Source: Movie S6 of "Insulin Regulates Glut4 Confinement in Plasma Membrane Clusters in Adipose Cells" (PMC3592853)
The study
The authors isolate adipose cells from rat epididymal fat, transfect them with tagged GLUT4, and use TIRF microscopy with sparse photoactivation to follow single GLUT4 molecules at the plasma membrane, with and without insulin.

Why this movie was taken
It follows one activated GLUT4 molecule in relation to a GLUT4 cluster. Cells were co-transfected with HA-GLUT4-EOS (photoswitchable, green to red) and HA-GLUT4-GFP. Left panel, green: conventional TIRF image of HA-GLUT4-GFP plus non-activated HA-GLUT4-EOS, i.e. the bulk GLUT4. Right panel, red: sparsely activated HA-GLUT4-EOS molecules, apparently in the same field. The white circle, at the same position in both panels, marks the cluster site. Red spots can also vanish by bleaching. Whether this cell received insulin is not stated. The printed clock runs from 0.0 to 62.6 s over 314 frames, about 0.2 s apart. Scale bar 2 µm.

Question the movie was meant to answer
How does the activated GLUT4 molecule behave over time relative to the circled cluster?

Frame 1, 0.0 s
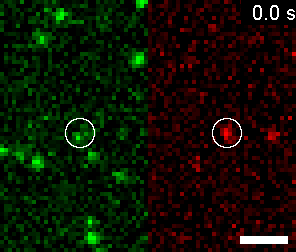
The adipose cell stores the glucose transporter GLUT4 in intracellular vesicles and, from other work, responds to insulin by fusing more of them with the plasma membrane, where GLUT4 lets glucose in; endocytosis later retrieves it. In that membrane GLUT4 exists both as stationary clusters, thought to form where vesicle fusion retains it, and as dispersed, diffusing molecules (PMC10600063); other studies place some clusters in clathrin coats. TIRF excites only the lowest 100-200 nm or so of the cell, so bulk GLUT4 (GFP plus unconverted EOS) reports both membrane clusters and vesicles lying just beneath. Photoconverting a few EOS copies lets single transporters be followed, to test whether one stays in a cluster, leaves it or arrives from outside.

At the start, bulk GLUT4 is unevenly distributed, with several bright puncta over a faint background that probably includes dispersed transporter. The circled site looks weak, dimmer than its brightest neighbours, but one noisy bulk image cannot show whether its cluster is small. An activated GLUT4 signal already sits there as a compact, diffraction-sized spot. A second lies about 2 µm away, where bulk GLUT4 shows no obvious cluster, and a fainter third about 4 µm away beside a bright bulk punctum. One frame cannot tell whether the circled signal is one molecule or two, held or passing through, nor whether it is in the membrane or a docked vesicle.

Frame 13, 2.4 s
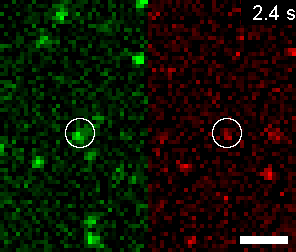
The circled cluster holds bulk GLUT4 throughout. It looks stronger from 0.8 s than in the first image, but only three bulk images cover these 2.4 s, and a difference of this size is within what one noisy image can give, so recruitment, vesicle docking and fusion are not shown.

The activated GLUT4 signal at the site does change. It is strong for about the first 0.8 s, apart from a dip at 0.4 s, then falls to less than half and continues as a dim spot in the same place to 2.4 s, nearly absent only at 1.2 s. No bright spot leaves the circle. Either two activated copies were there and one has gone dark or bleached, or one EOS is emitting less. The remaining dim copy is probably held in the cluster.

The activated GLUT4 about 2 µm away also stays put, without an obvious bulk cluster, so limited movement alone does not prove cluster capture. Other activated molecules become visible nearby, from photoconversion or arrival; one lights up at 1.0 s over a small bulk concentration and stays there, so the circled cluster is not the only holding site.

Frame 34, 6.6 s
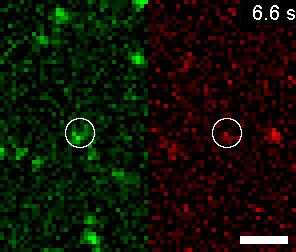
The circled GLUT4 cluster is persisting rather than growing or dispersing: its bulk signal is lower in the two images covering 3.2-5.4 s but is again distinct from 5.6 s. A long-docked vesicle is still possible.

Activated GLUT4 signal at this site disappears for about 1 s, from 3.2 to 4.0 s, returns faintly at 4.2 s and as a compact spot by 4.4 s, then continues with dips to 6.6 s. Its return to the same spot favours a blinking EOS on a held transporter, though a second molecule could mimic this.

The activated GLUT4 2 µm away remains in place at steady brightness, still without a clear bulk cluster. Another activated spot, below it, stays over a small bulk concentration and disappears after 5.8 s; departure, a dark period and bleaching all fit. On the other side of the cluster, a spot that starts beside a bulk punctum shifts by roughly 0.8 µm, consistent with slow diffusion if it is one molecule.

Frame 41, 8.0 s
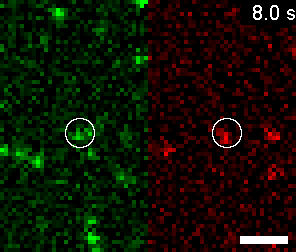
The activated GLUT4 is most likely still held at the circled cluster. Its signal is nearly lost at 6.8 s and weak at 7.0 s, then is compact from 7.2 s in nearly the same place and stays clear through 8.0 s. No bright spot is seen crossing the circle's edge, so EOS blinking on a retained transporter explains this better than exit and re-entry. A second copy converted in the same cluster would look the same.

The bulk GLUT4 concentration is unchanged between 6.8 and 8.0 s, though ragged. The bulk image is renewed only about every 1.2 s and held in between, so these are just two samples of the cluster and faster bulk changes cannot be seen.

The GLUT4 2 µm away stays confined, and only a faint bulk patch accompanies it at 8.0 s. Below it, activated signal reappears at 8.0 s in the place it occupied before, over the elongated bulk concentration, by blinking, new conversion or arrival.

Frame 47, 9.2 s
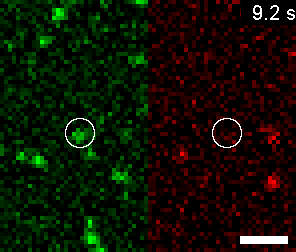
The activated GLUT4 is still most likely held at the circled cluster. Its signal is strong at 8.0 s, then varies from frame to frame, compact at 8.6 s, weaker at 8.8 s and near noise at 9.2 s, always in the same place. One dim frame is too little to call bleaching or departure at this photon count, and no spot crosses the edge.

The cluster itself persists, with bulk GLUT4 slightly more compact at 9.2 s.

The activated GLUT4 2 µm away remains confined over a faint bulk patch seen at both 8.0 and 9.2 s, so it may sit in a weak cluster after all. The one below it brightens beside the elongated bulk concentration. In contrast, GLUT4 on the opposite side moves roughly 0.6 µm, mostly after 8.8 s, consistent with mobile transporter.

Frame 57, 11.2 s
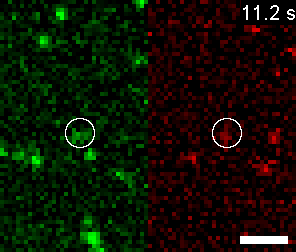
The circled cluster is probably still holding its activated GLUT4. A compact spot is clear at 9.6 s, and dimmer signal continues in nearly the same place through 11.2 s, when it looks broader. The dim frames around 9.2 s were therefore not bleaching, and EOS blinking on a retained transporter fits; another converted copy at the site remains possible. The broadening is too dim to show release.

Bulk GLUT4 at the site is somewhat dimmer and more ragged in the image covering 10.4-11.2 s, within its usual image-to-image variation, while the small bulk punctum just outside it looks stronger. Exchange between them is not shown.

The GLUT4 2 µm away remains confined. Below it, activated GLUT4 is not visible there at 9.8-10.2 s, returns at 10.4-10.6 s, and lies about 0.6 µm away at 11.2 s; meanwhile its neighbouring bulk concentration fades and stretches. If this is one molecule, it is only loosely held. GLUT4 on the opposite side also shifts about 0.5 µm after 10.4 s.

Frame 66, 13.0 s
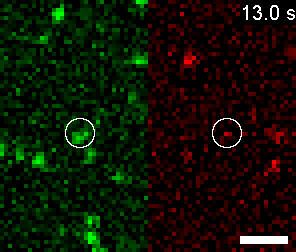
The circled cluster still holds its bulk GLUT4, and an activated copy is most likely retained in it. Bulk signal is compact again by 11.6 s and stays distinct in the newer bulk image at 12.8-13.0 s, so the cluster is not dispersing. Activated signal at the site alternates between faint and compact (clearest at 11.8 s, small at 13.0 s) without crossing the edge. The broadening at 11.2 s therefore did not lead to visible release.

By contrast, the activated GLUT4 below the 2 µm neighbour shifts about 0.6 µm by 11.8 s, is lost at 12.4 s, then reappears dim and broad at 12.8 s and about 1 µm from its 11.8 s position at 13.0 s. If it is one molecule, it is now diffusing.

GLUT4 on the opposite side roams less, beside a bright bulk punctum, possibly through transient capture. From 11.4 s another activated spot lights up at a place where one was already seen at 0.6-1.0 and 6.0-7.0 s. It stays put there without any bulk cluster, so either one copy blinks with dark periods of several seconds or the place holds GLUT4 repeatedly.

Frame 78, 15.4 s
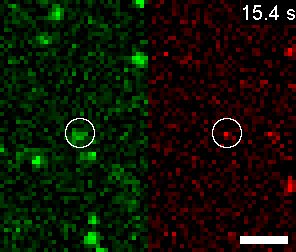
The circled cluster still appears to hold an activated GLUT4, whose signal varies without crossing the edge. It is compact at 13.4 s, fainter at 13.8 s, stronger but elongated at 14.2 s, nearly lost at 14.6 s, and a tiny spot at 15.4 s. The shifts within the circle could be small movement inside the cluster, but at this photon count noise explains them equally well.

Bulk GLUT4 tightens in the 14.2 s image and is dimmer and broader at 15.4 s, a fluctuation like earlier ones rather than dispersal. The punctum just outside weakens and recovers oppositely, but two bulk images cannot show exchange.

The activated copy away from any clear cluster, lit since 11.4 s, fades at 13.8 s, recurs in place at 14.2 and 15.0 s, and fades again, so this stop-start emission is not peculiar to clusters and fits EOS blinking. The molecule below the 2 µm neighbour shifts a further 0.8 µm or so by 13.4 s and then wanders less. GLUT4 on the opposite side is lost by 14.2 s, by bleaching, a dark period or departure.

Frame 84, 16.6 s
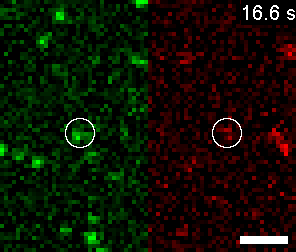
The circled cluster probably still retains its activated GLUT4, while a transporter outside crosses the membrane over the same second. The circled signal is nearly lost at 15.6 and 16.0 s, but returns as a compact spot at 16.2-16.4 s without crossing the edge, again fitting EOS blinking on a held molecule. Its weaker, broader outline at 16.6 s is too dim to show movement or release.

The molecule below the 2 µm neighbour is no longer lingering. Its signal advances about 1.5 µm in 1.2 s, in steps of roughly 0.1-0.5 µm, and ends about 0.8 µm from that neighbour. The pace fits diffusion in the plasma membrane; this run is fairly directed, but too short to prove transport. The neighbour remains over its faint bulk patch, and capture of the arriving molecule is not shown.

Bulk GLUT4 at the circled site stays concentrated at 16.4 s. The punctum just outside dims, but so does a distant one, so this gives no specific support for exchange.

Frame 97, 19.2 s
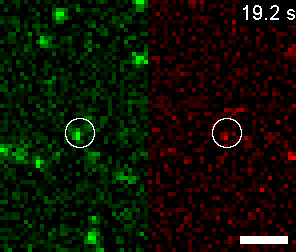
The circled cluster most likely still retains its activated GLUT4, and the pairing is clearer now: at 18.8-19.2 s the transporter and the brightest part of the cluster lie within about 0.2 µm of each other. Activated signal strengthens at 17.0 s, is weak at 17.2-17.4 s, then stays as a small spot through 19.2 s without crossing the edge. This again fits EOS blinking, although another converted copy in the cluster could contribute. Bulk GLUT4 is weak and ragged around 18.0 s but compact by 18.8 s, so the cluster endures this dip too.

Just outside the circle, a faint patch of activated signal appears at 19.2 s while the circled spot is still lit. It is not the held molecule, and it shows that other activated copies can light up or pass close to this cluster.

The roaming molecule comes within about 0.3 µm of the 2 µm neighbour at 16.8 s and is lost by 17.0 s. No lasting brighter spot forms there, so capture is not supported. The neighbour itself has fallen to roughly half its earlier brightness since about 13 s, as if one of two copies bleached or one EOS emits less, and is undetectable at 19.2 s. A spot then visible about 0.5 µm from the roaming molecule's last clear position could be that transporter returning from a dark period, or a different copy.

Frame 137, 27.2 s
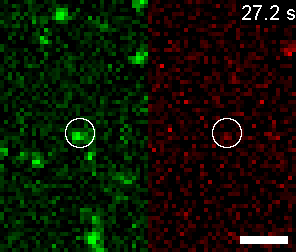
The circled cluster remains intact, and an activated GLUT4 is most likely still retained in it. Over these 8 s its dim spot keeps returning within about 0.1 µm of one position. It fades in single frames, as at 23.2 s, but never stays dark as long as the 1 s gap near 3-4 s. Position scatter does not grow with time, as expected for a molecule held within the localisation error and not for one drifting in and out. Another converted copy in the same cluster would look the same.

Bulk GLUT4 is at its brightest in the 21.2 and 23.6 s images and nearer its usual level at 24.8-26.0 s. Slight, passing recruitment or a vesicle nearer the membrane is possible.

The faint patch just outside the circle at 19.2 s lasts only until about 19.8 s. The 2 µm neighbour recurs over its faint bulk patch, so its absence at 19.2 s was not final bleaching if this is the same copy. Another activated GLUT4, about 4 µm from the circle and present on and off since the start, stays within about 0.3 µm of a bright bulk punctum, so a second cluster probably retains transporter too.

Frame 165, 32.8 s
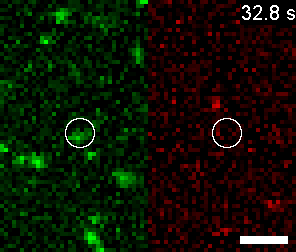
The GLUT4 cluster now appears to release an activated transporter. The held spot stays dim to 30.0 s. At 30.2 s the signal in the cluster brightens two- to threefold and stays mostly high to 31.0 s. From 31.2 to 32.6 s a spot of ordinary single-copy brightness sits at the circle's edge, 0.7-0.8 µm from the cluster core, as if briefly detained there. At 32.8 s it lies about 1.4 µm from the core, heading outward. The sequence core, edge, outside fits escape into the membrane followed by diffusion.

Which copy escapes is uncertain. While the edge spot is lit, the core keeps close to its earlier dim signal until about 32.0 s, then goes dark. Two activated copies therefore seem to be present: one that lights up or arrives at 30.2 s, and the long-held one, which may bleach, go dark or be the one that leaves. A single copy hopping between core and edge is less likely, since both spots are clear at once at 32.0 s.

The timing is uncertain too. The bulk image, elsewhere almost always renewed every 1.2 s, is renewed seven times between 29.8 and 32.8 s on the clock, so frames are probably missing and the true interval may be several seconds longer.

Bulk GLUT4 remains concentrated at the site, so a transporter can leave without disassembly or wholesale endocytosis. The 2 µm neighbour stays confined.

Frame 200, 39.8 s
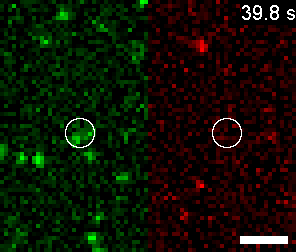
The GLUT4 molecule that left the cluster is now roaming the plasma membrane. A single compact spot is about 1.8 µm from the site at 34.0 s, 2.0 µm at 35.2 s and 3.8 µm at 39.8 s. It zigzags and doubles back around 37.4-38.6 s. Up to 39 s its mean squared displacement rises steadily with time and gives about 0.2 µm²/s, as expected for lateral diffusion rather than directed vesicle transport; over the same time lags the signal held in the cluster showed no measurable spread. A jump of about 1 µm near 39.2 s may span a few missing frames. The molecule ends about 0.4 µm from a small bulk punctum, but one view does not show capture.

The circled site stays at background throughout from 32.8 s, far longer than any dark period seen there before, so no activated copy remains lit in it. One copy left; whether the long-held copy was that one or bleached near the same time remains open. Because bulk GLUT4 is still there, the earlier dim signal was not spill-over from the bulk label. The cluster, compact at 34.0 s and broad at 39.8 s, has outlasted the departure by about 7 s.

The 2 µm neighbour keeps recurring in place, so the contrast between held and mobile GLUT4 exists within the same membrane.

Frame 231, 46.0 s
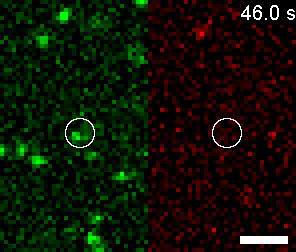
The GLUT4 molecule that left the cluster slows down beside the small bulk GLUT4 punctum. It is undetectable at 40.8-41.4 s, reappears about 1 µm away at 41.6 s and is still moving freely to about 43.4 s. The gap is probably an EOS dark period, although a different copy could have appeared. From 43.8 to 45.0 s it then stays on average 0.3 µm from the punctum's centre before shifting to about 0.6 µm. Over 43.6-47.4 s it spreads only about 0.4 µm in 1 s, half of what its earlier diffusion predicts. That fits brief, loose association with this second cluster, but a slow stretch by chance or a local membrane barrier would look similar, and it does not settle on the centre. At 46.0 s it is about 4.3 µm from the circle.

The circled site shows only isolated noise, with no recurring spot. Its bulk GLUT4 persists with a compact core, about 14 s after the departure. The 2 µm neighbour keeps recurring in place.

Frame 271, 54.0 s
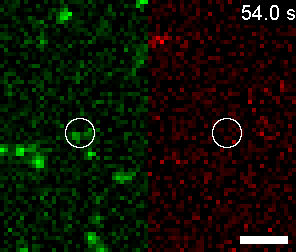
The GLUT4 molecule that left the cluster now moves in a stop-and-go way. It leaves the small bulk punctum and, from 47.6 to 50.6 s, stays within about 0.2 µm of one place roughly 0.9 µm from that punctum. It stops again about 0.5 µm further on from 51.2 to 52.6 s, then shifts about 1 µm between 52.8 and 53.4 s and is about 1.3 µm from the punctum by 54.0 s. During the 3 s stop its mean squared displacement levels off at about 0.08 µm², roughly a tenth of what its free movement would give, so chance is an unlikely explanation. No bulk cluster lies at either stopping place. Transient confinement therefore does not need a visible GLUT4 cluster; a cytoskeletal fence, a small clathrin or lipid patch, or binding to a partner protein are all guesses.

The circled site shows no recurrent activated signal, about 21 s after the release. Its bulk GLUT4 is compact through 51.4 s, then weak by 54.0 s. Earlier dips recovered, so dispersal cannot be called yet. The 2 µm neighbour is now barely above noise; dimming, a dark period and bleaching all fit.

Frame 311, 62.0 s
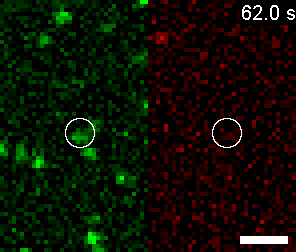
The GLUT4 cluster has outlasted the escape of an activated transporter by about 29 s. Bulk GLUT4 at the circled site recovers from the weak images around 54-55 s, is clearest at 57.2-58.2 s and remains concentrated, though broader, at 62.0 s, so that dip was not dispersal. Averaged over many images it is some 17% weaker since the release than before; most other puncta did not weaken, but one faded much more, so slow loss from the cluster is possible but not established. No activated spot re-forms there.

The molecule that left is moving again after its stops but gains no distance. It shifts about 0.7 µm outward by 58.0 s, is there again at 60.6 s and returns by 62.0 s to within about 0.2 µm of its 54.0 s position. It skirts the limit of the imaged field and drops out repeatedly, including 59.0-59.4 and 60.8-61.8 s, so blinking or brief exits may hide longer excursions.

Activated signal recurs at the 2 µm neighbour's position, clearly at 58.0 s, making final bleaching by 54.0 s unlikely. Overall, the sequence favours prolonged but reversible retention in a cluster that survives the loss of individual transporters, although identity cannot be proved: the copy held for 31 s and the copy that left may be different molecules.

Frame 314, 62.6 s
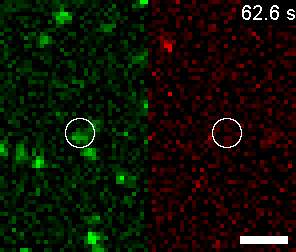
The GLUT4 molecule that probably left the cluster is still diffusing in the plasma membrane as the recording ends. Its spot dims at 62.4 s but remains traceable, and is compact again at 62.6 s, about 0.4 µm from its 62.0 s position. This short drift is back toward the circle, but the molecule is still about 4.4 µm away, so it is not a return. It also comes within about 1 µm of the small bulk punctum, without evident capture. Short steps that change direction suit lateral diffusion, though at this signal level part of each step is localisation error.

The circled site shows one bright pixel at 62.4 s that does not recur, so re-binding is not supported. Bulk GLUT4 there is unchanged, but that image is probably held since 62.0 s and adds no new evidence. A very weak, diffuse signal about 2 µm from the circle at 62.6 s may be the confined neighbour, but is close to noise.

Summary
GLUT4 lets glucose into the adipose cell from the plasma membrane, where it can diffuse freely or be held in clusters. From other work, insulin raises its surface level through vesicle fusion and shifts clustered GLUT4 towards mobile molecules (PMC10600063); endocytosis retrieves it. Here, bulk GLUT4 stays concentrated at the circled site from 0.0 to 62.6 s, with fluctuations but no disassembly. An activated GLUT4 signal sits there from 0.0 s and stays within about 0.1 µm of one place, with one dark period of about 1 s near 3-4 s, most simply EOS blinking on a held transporter. At 30.2 s the signal brightens two- to threefold. From 31.2 to 32.6 s a spot sits at the circle's edge, and by 32.8 s it is outside and the site is at background. The spot then diffuses at about 0.2 µm²/s, reaches 3.8 µm by 39.8 s, slows and pauses, and ends about 4.4 µm away. Elsewhere, some activated GLUT4 stays confined while other copies roam.

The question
The movie answers partly. An activated GLUT4 is held in the cluster for about 31 s, and at 31-33 s an activated GLUT4 escapes, diffuses in the membrane and does not return, while the cluster survives. Retention is supported by 0.0, 7.2-8.0, 18.8-19.2 and 30.0 s; release by 30.2-31.0 (core), 31.2-32.6 (edge) and 32.8 s (outside); roaming by 34.0-39.8 s; and cluster survival by 57.2-62.6 s. The simplest story is one molecule held and then freed. However, the dim core signal remains until about 32.0 s while the edge spot is already lit, so a second copy that lit up or arrived at 30.2 s may be the one that left, with the long-held one bleaching or going dark. Bulk images are renewed unusually often during the escape, so frames are probably missing and its true duration is longer than the clock shows. Retention began before recording, so 31 s is a minimum. TIRF alone does not exclude a docked vesicle before release.

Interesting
Several bulk GLUT4 puncta keep their positions from 0.0 to 62.6 s, suggesting anchored, long-lived sites, perhaps clathrin lattices or docked vesicles. I am confident of the persistence but not the cause. Clathrin imaging and surface HA labelling with a membrane-impermeant antibody would separate these.

The confined GLUT4 2 µm away sits on a faint bulk patch that is clear when all bulk images are averaged. The patch does not fade when the activated signal halves after about 13 s, so it is not spill-over. Small assemblies below easy detection may also retain transporters; I am fairly confident of both. Yet another activated copy stays put where no bulk cluster is found, so immobility does not require one. Mapping many activated molecules would test how common each is.

The released molecule moves in stops and starts: it slows beside a small bulk punctum at about 44-45 s and stays within about 0.2 µm of one place from 47.6 to 50.6 s, with no cluster there. Cytoskeletal fences or weak binding sites could do this. I am confident of the 3 s stop, unsure of its cause. Many tracks with a brighter, less blinking label, before and after actin disruption, would decide.

